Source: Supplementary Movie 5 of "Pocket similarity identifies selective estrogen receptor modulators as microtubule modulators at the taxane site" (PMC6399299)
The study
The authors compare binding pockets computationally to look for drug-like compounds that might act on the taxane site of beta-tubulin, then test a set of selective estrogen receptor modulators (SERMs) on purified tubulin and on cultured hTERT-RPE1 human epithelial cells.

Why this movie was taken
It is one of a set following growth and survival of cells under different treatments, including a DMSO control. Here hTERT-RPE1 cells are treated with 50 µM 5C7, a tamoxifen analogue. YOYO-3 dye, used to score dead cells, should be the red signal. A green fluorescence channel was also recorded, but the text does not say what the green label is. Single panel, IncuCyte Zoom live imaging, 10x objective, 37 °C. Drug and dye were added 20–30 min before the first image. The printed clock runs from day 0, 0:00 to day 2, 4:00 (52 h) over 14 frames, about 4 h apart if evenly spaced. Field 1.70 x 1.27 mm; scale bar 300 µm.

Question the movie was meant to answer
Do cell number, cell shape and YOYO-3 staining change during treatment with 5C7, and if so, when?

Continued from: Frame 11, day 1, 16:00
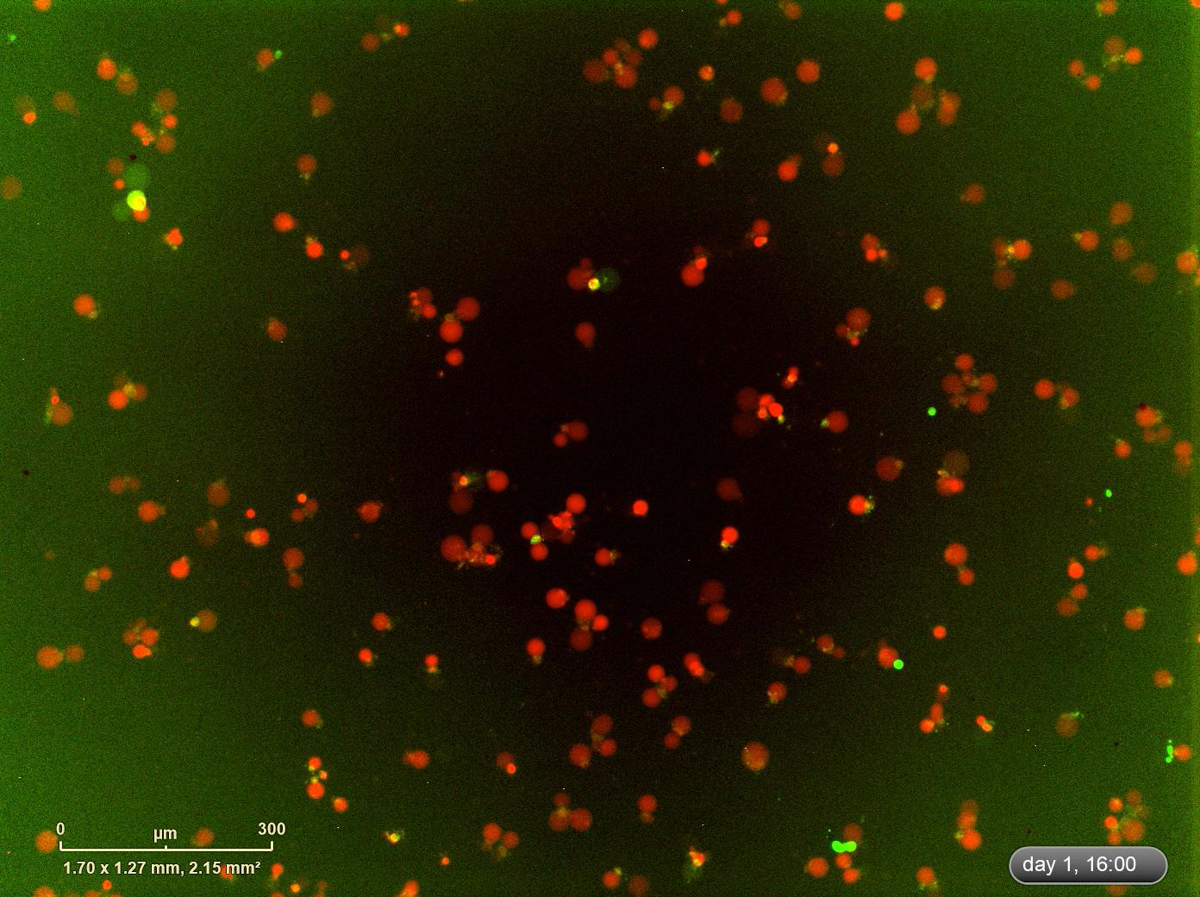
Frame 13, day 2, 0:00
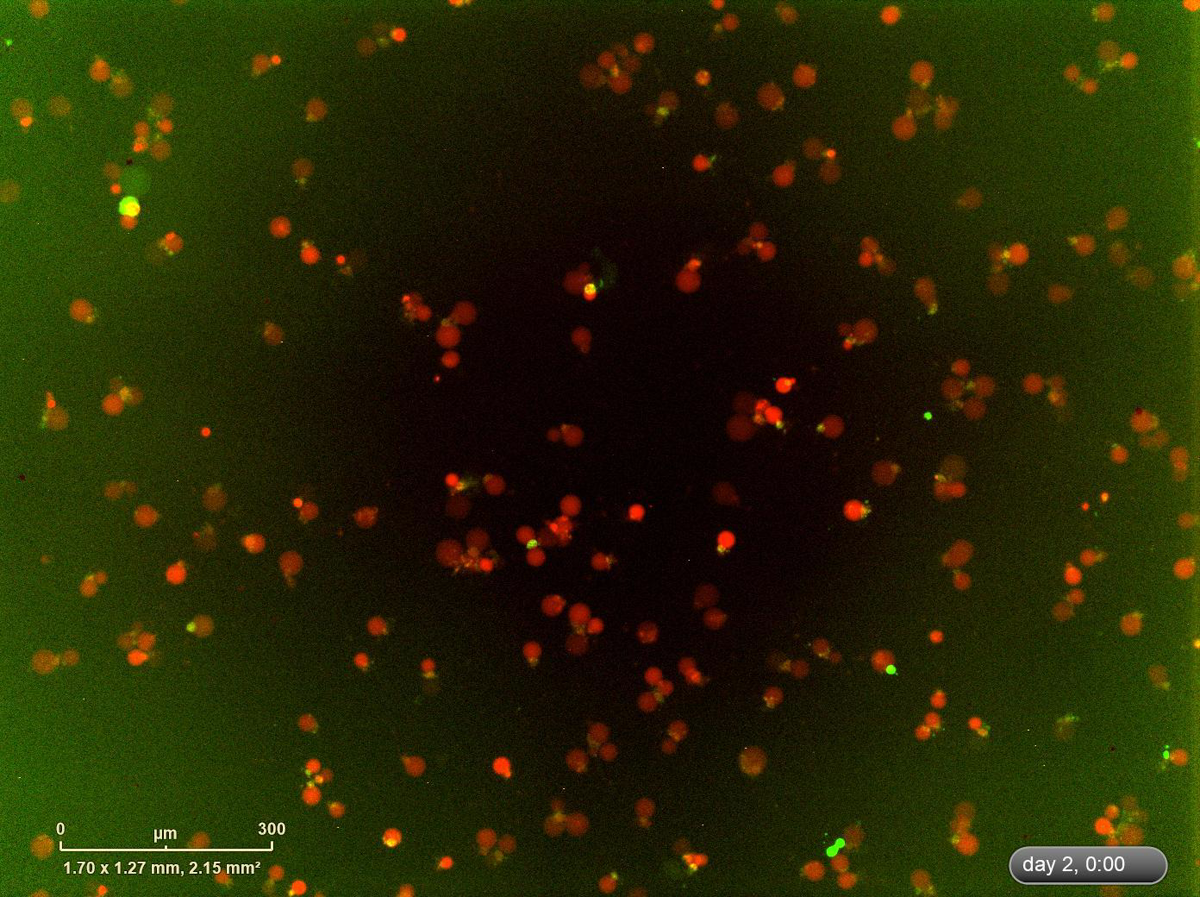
Cell death is essentially finished, and what continues is slow breakdown of corpses. Many large YOYO-3-positive spheres have dimmed while holding their places, probably as nucleases degrade their DNA and RNA or fragments leak out, though dye bleaching could contribute. Late YOYO-3 intensity may therefore understate the number of dead cells.

Other corpses still swell, out of step with the rest: the narrow remnant right of centre and a small core near the bottom had each rounded into a brighter sphere by 20:00, and the core in the left-centre cluster followed by 0:00. Swelling thus seems to come before fading. The label-containing balloon above centre has crumpled into a faint wisp, as expected if its thin membrane ruptured.

A small label-positive fragment at right became YOYO-3-positive by 20:00. The joined lobes near the bottom still exclude the dye but have turned without respreading, so they are intact yet probably barely attached; sealed membranes alone do not show viability.

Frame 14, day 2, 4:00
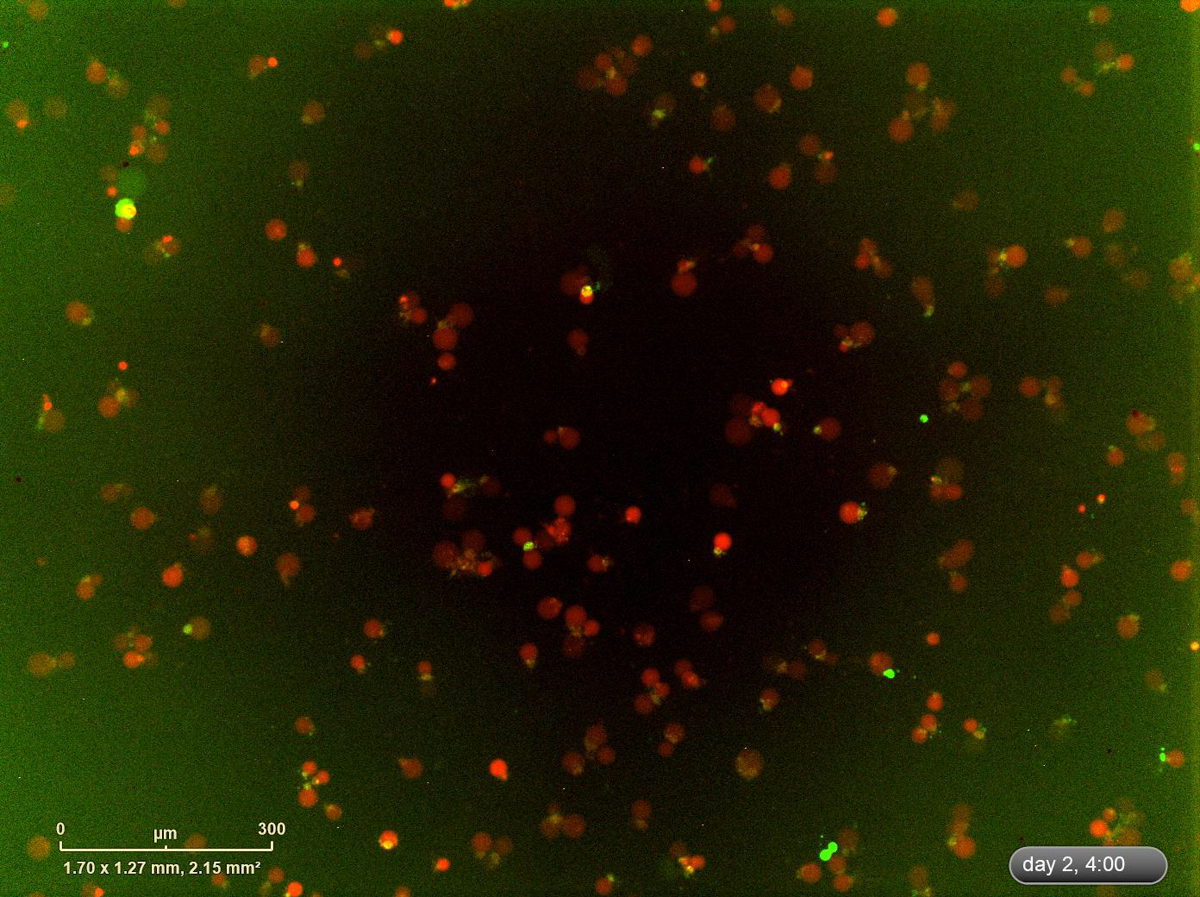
No living population remains to respond, and corpses are losing stained material faster than before. YOYO-3-positive spheres hold their places, but a typical one dims by about a quarter in these four hours and has lost about two fifths since day 1, 16:00. Loss is uneven: one in the left-centre group fades sharply, while its neighbour and roughly a tenth of the others barely change. That favours rupture and escape or digestion of nucleic acid over uniform dye bleaching. A small stained body at left disappears and a similar one appears some 150 µm away, continuing a drift from the previous interval, so it is probably a loose corpse rather than a new death. The joined lobes near the bottom and about three small compact bodies still exclude YOYO-3 but do not respread, so their viability remains uncertain.

Across 52 h, cell number never visibly rises. Shape collapses mainly between 4 and 12 h, YOYO-3 entry follows in staggered fashion, most of it done by 20–24 h, and the last few cells fail by about 32–40 h. DMSO-treated cells spread, multiply and almost fill the field while stained bodies stay at five or six, so the death goes with 5C7 treatment. It fits apoptosis-like death with secondary necrosis, but these data cannot separate tubulin disruption from general toxicity.

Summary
HTERT-RPE1 cells need an intact plasma membrane and a cytoskeleton that keeps them spread and crawling. In 50 µM 5C7 they lost movement and shape first and membrane integrity later. At 0:00 well over a hundred cells were attached and mostly spindle-shaped, and about five bodies were YOYO-3-positive. By 4:00 scattered cells had died, and survivors had lost their ruffled fronts and largely stayed in place. By 8:00 about half had pulled in their processes, rounded or blebbed, many while still excluding YOYO-3. Rounded cells then became permeable out of step with one another. About twenty spread cells remained at 12:00, about five at 20:00, and essentially one clear spindle at day 1, 0:00. Most membrane failure was done by 20–24 h, with the last few cells failing by 32–40 h. Corpses swelled into YOYO-3-positive spheres, then faded through day 2, 4:00, probably as nucleic acid degraded or escaped. The sequence resembles apoptosis followed by secondary necrosis, but no apoptotic marker was imaged. I saw no clear divisions or recovery.

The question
Yes, all three change. Shape changes mainly between 4:00 and 12:00. YOYO-3-positive bodies or clusters go from about 5 at 0:00 to 16 at 4:00, 40 at 8:00, 80 at 12:00 and 125 at 20:00, then level off near 130 from day 1, 0:00. Intact cells show no visible increase at any point and fall to almost none. The frames at 0:00, 8:00, 12:00 and day 1, 0:00 show this best. The DMSO movie answers whether treatment matters: there cells multiply until they almost fill the field, and stained bodies stay at five or six. This is one field per treatment, so it gives no spread between replicates. The movie does not show whether tubulin is the target: neither microtubules nor chromatin is visible. The analogue 5C6 at the same dose is faster, with cells already rounded at 0:00 and about a hundred bodies stained by 4:00.

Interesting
First, crawling seems to stop before cells round. Between 0:00 and 4:00 cell outlines overlap about three times as much as in DMSO, and ruffled fronts disappear. Microtubule, actin or energy failure could each do this. Imaging tubulin and actin every few minutes, with an ATP reporter, would separate them. Several of the last cells to die also appear among the broadest at 8:00; large or polyploid cells may buffer the drug better, but few cells are involved.

Second, corpses swell from about 20:00, and total YOYO-3-positive area triples by day 1, 16:00–20:00 while the number of stained bodies stays nearly flat; a typical corpse then loses about two fifths of its signal by the end. I am confident of both changes, less so of the cause: water entry and chromatin dispersal, then nuclease digestion or leakage. Bleaching alone is unlikely, because some corpses barely dim and 5C6-treated corpses, which died earlier, fade earlier. Stained area and intensity may thus misreport death. A histone marker with a membrane dye would show what swells.

Third, one cell near the bottom rounded, stretched again to about 50 µm between 20:00 and day 1, 4:00, then drew in to joined lobes that still exclude YOYO-3 at day 2, 4:00. Its stretching suggests it was alive then; whether it still is at the end I cannot tell. Drug washout, a mitochondrial potential dye and a nuclear stain would test it.

